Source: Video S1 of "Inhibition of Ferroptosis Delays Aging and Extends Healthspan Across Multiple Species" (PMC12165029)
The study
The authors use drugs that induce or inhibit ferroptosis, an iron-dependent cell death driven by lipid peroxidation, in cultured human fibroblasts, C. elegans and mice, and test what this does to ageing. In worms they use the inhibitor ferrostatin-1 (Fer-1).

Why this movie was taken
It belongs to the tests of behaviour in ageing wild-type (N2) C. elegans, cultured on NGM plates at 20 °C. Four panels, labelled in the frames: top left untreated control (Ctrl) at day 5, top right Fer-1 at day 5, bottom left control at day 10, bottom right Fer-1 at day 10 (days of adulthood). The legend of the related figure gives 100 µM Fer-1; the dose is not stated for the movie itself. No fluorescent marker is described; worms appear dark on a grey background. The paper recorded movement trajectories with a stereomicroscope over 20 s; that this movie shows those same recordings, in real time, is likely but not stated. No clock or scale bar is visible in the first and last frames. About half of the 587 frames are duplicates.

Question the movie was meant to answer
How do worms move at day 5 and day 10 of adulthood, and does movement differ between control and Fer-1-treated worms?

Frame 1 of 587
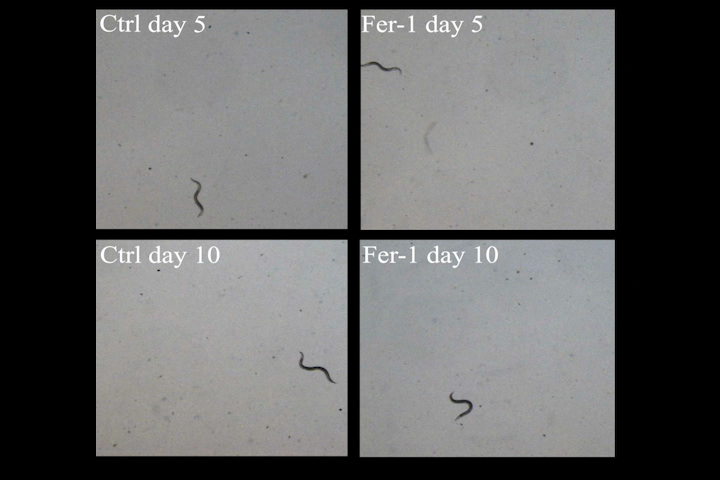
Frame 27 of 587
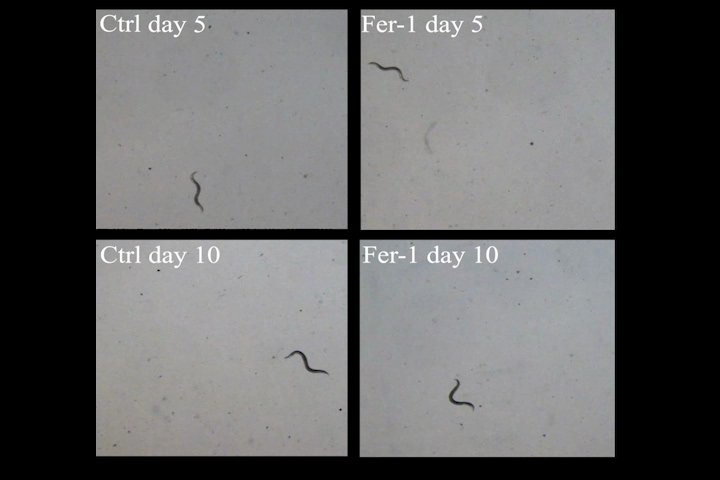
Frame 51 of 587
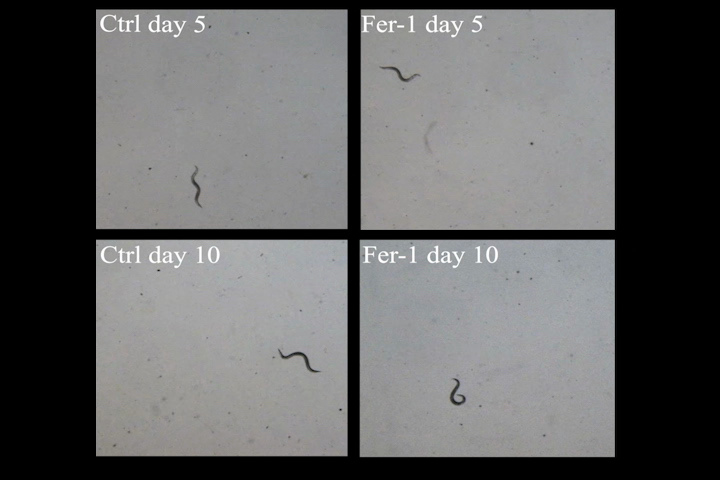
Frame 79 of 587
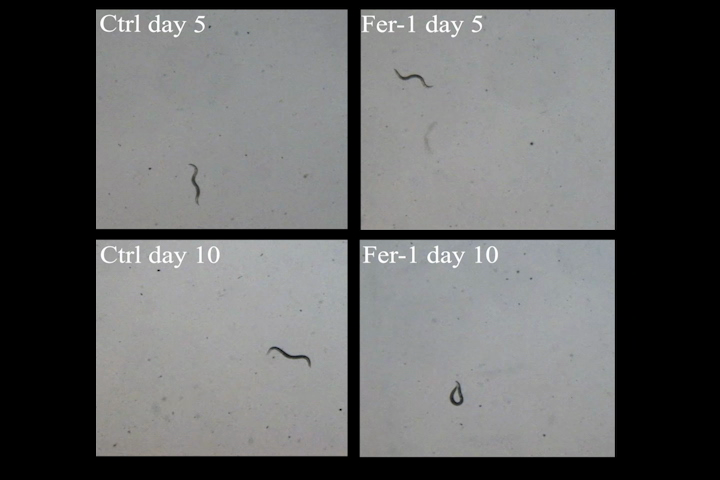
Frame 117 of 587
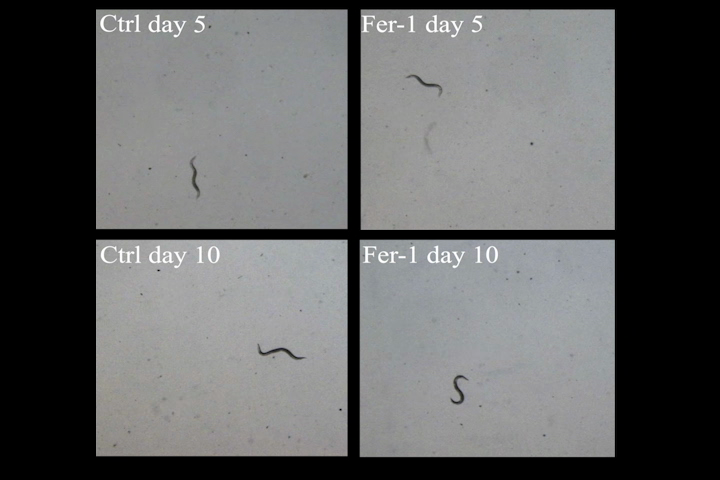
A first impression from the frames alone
The untreated old worm's head rhythm slows steadily through the movie. Same-side head hooks (the side the head is on at frame 1) peak at about frames 1, 51, 115, 188, 269, 354, 447 and 540. The full cycle therefore lengthens from about 50 frames to about 65, 73, 81, 85 and then just over 90. Opposite-side hooks near frames 79, 148, 218, 305, 390 and 495 lengthen in a similar way. These are sampled-frame estimates, good to roughly 10 frames. The notes treated the late slowing at frames 499-577 as a passing dip, but here it looks like the end of a drift spanning the whole recording. The Fer-1 day-10 worm, once crawling forward after its turn, shows no such drift: its same-side hooks recur about every 52-65 frames. Inference: arousal from handling may be wearing off, the motor rhythm or muscle may be tiring with use, or the worm may be moving into a slower state. A Fer-1 effect on endurance, not on starting speed, would be a new way to read the assay, but n is 1 per group.

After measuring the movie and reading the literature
One untreated old worm's crawling rhythm slows
Over one short recording a single untreated ten-day-old worm took progressively longer over each body wave, but another worm's rhythm drifted too and then recovered, so this one animal cannot show tiredness or a drug effect.

The slowing is real, in one worm of four. I traced every body on every frame. The day-10 control's wave cycle lengthens from about 57-60 frames to about 97-104 over some seven cycles, equally fast at neck and mid-body. A line fits better than a step, though speed and phase-based period are fairly flat until about frame 200. The reader's hook times hold to about ten frames; only the first cycle was underestimated. The day-10 Fer-1 worm, after its opening turn, rises from 53 to 63 frames and returns to 51.

Editing does not explain it. Up to frame 496 every panel receives fresh camera images at the same rate, and the control's cycles still lengthen when counted in those images, from 23 to 37. Frame blending after about 498 comes too late.

What cannot be done comes first in judging the cause: there is no second worm per group, rest period, tap or longer clip. So fatigue, waning arousal and local surface cannot be separated here. The worm's bends deepen while progress per wave stays near 0.4 body length, which makes weakness or slipping less likely. I first thought the worm was simply slowing to curve, since Hums and colleagues found that undulation frequency falls as tracks curve. My test went against that as the whole answer: in straighter cycles the slowing is almost undiminished, and after removing the time trend neither turn angle nor bend depth predicts period. A weak link with one-sided neck bending remains, but the Fer-1 day-10 worm shows the opposite link.

The other worms argue for ordinary drift. The Fer-1 day-5 worm slowed by up to 1.47-fold and then recovered; the control day-5 worm quickened. Resampling their cycle-to-cycle changes yields a change as large as the control's in at least one worm of four about 21% of the time. Against this, the day-10 control has the largest rise, 1.73-fold, and does not recover before the clip ends. I therefore favour spontaneous drift at only about even odds. Arousal decay remains open; mechanical arousal exists, but the paper states no handling time.

Figure 4D shows the arched control track and Figure 4E averages 30 worms; neither shows change within a recording. The supplement, read in full, adds only the video title. What is new is one worm's time course. It is a practical reminder that a 20-second average can hide drift, not evidence of endurance loss or a Fer-1 effect.

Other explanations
1. Arousal decay after handling, about 20%. For: monotonic slowing in C10; mechanical arousal is known. Against: no transfer or delay is stated for the trajectory recordings; speed is flat to about frame 200; C5 quickens and F10 ends as fast as it began. Needed test: fixed rest and a late tap; cannot be run.
2. Local load or surface, about 8%. For: load slows and deepens bending; the background under C10 is darker at the end (161-162 falling to 153). Against: the period had already risen to 85-89 by frames 235-270 where the background was still about 162; that shading may be illumination. Needed test: a second worm over the same patch; cannot be run.
3. Fatigue, about 5%. For: old worm, no recovery. Against: bends deepen and distance per wave holds. Needed test: longer recording plus tap; cannot be run.
4. Editing artefact, about 1%; tested and rejected for frames 1-496.
5. Fer-1 effect on endurance, about 1% as something this movie could show: one worm per group, and the Fer-1 day-5 worm drifts.

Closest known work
Nearest: PMC4880447 (Hums 2016, passages opened). Same: undulation frequency changes gradually and falls as track curvature rises. Differs: young starved worms, populations; in C10 the slowing is present in straight cycles too. Left as new: only one day-10 worm's course over about seven cycles.
PMC3374838 (Omura 2012, passages opened): within-track speed fluctuation in wild type; no period trend or age in passages read.
PMC6162336 (Chew 2018, passages opened): arousal after mechanical stimuli lasting minutes; defined taps.
PMC8560089 (Ji 2021, passages opened): slower, deeper bending under load; imposed viscosity.
PMC4656132 (Hahm 2015, passages opened): peak speed in a 30 s recording right after transfer falls with age.
PMC7373428 (Jenkins 2020, passages opened): Lip-1 and SIH attenuate decline of velocity with age; no within-recording decay in passages read.
PMC10550322 (abstract only): persistent speed-up after electric shock.

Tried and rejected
Retiming or dropped frames (rejected to frame 496). Blending after 498 as the cause (rejected). Lost traction (distance per cycle held). Head-only slowing (rejected). Single abrupt step (worse than a line). My own first reading, that curving accounts for the slowing: not supported, because slowing persists in straighter cycles and the period-amplitude correlation (0.82) disappears on detrending (0.15). A neck-bias/period link in F10 has the opposite sign (first differences -0.66, p 0.01), so that link is not general. F10 before about frame 110 was not used: it loops and the centreline fails.

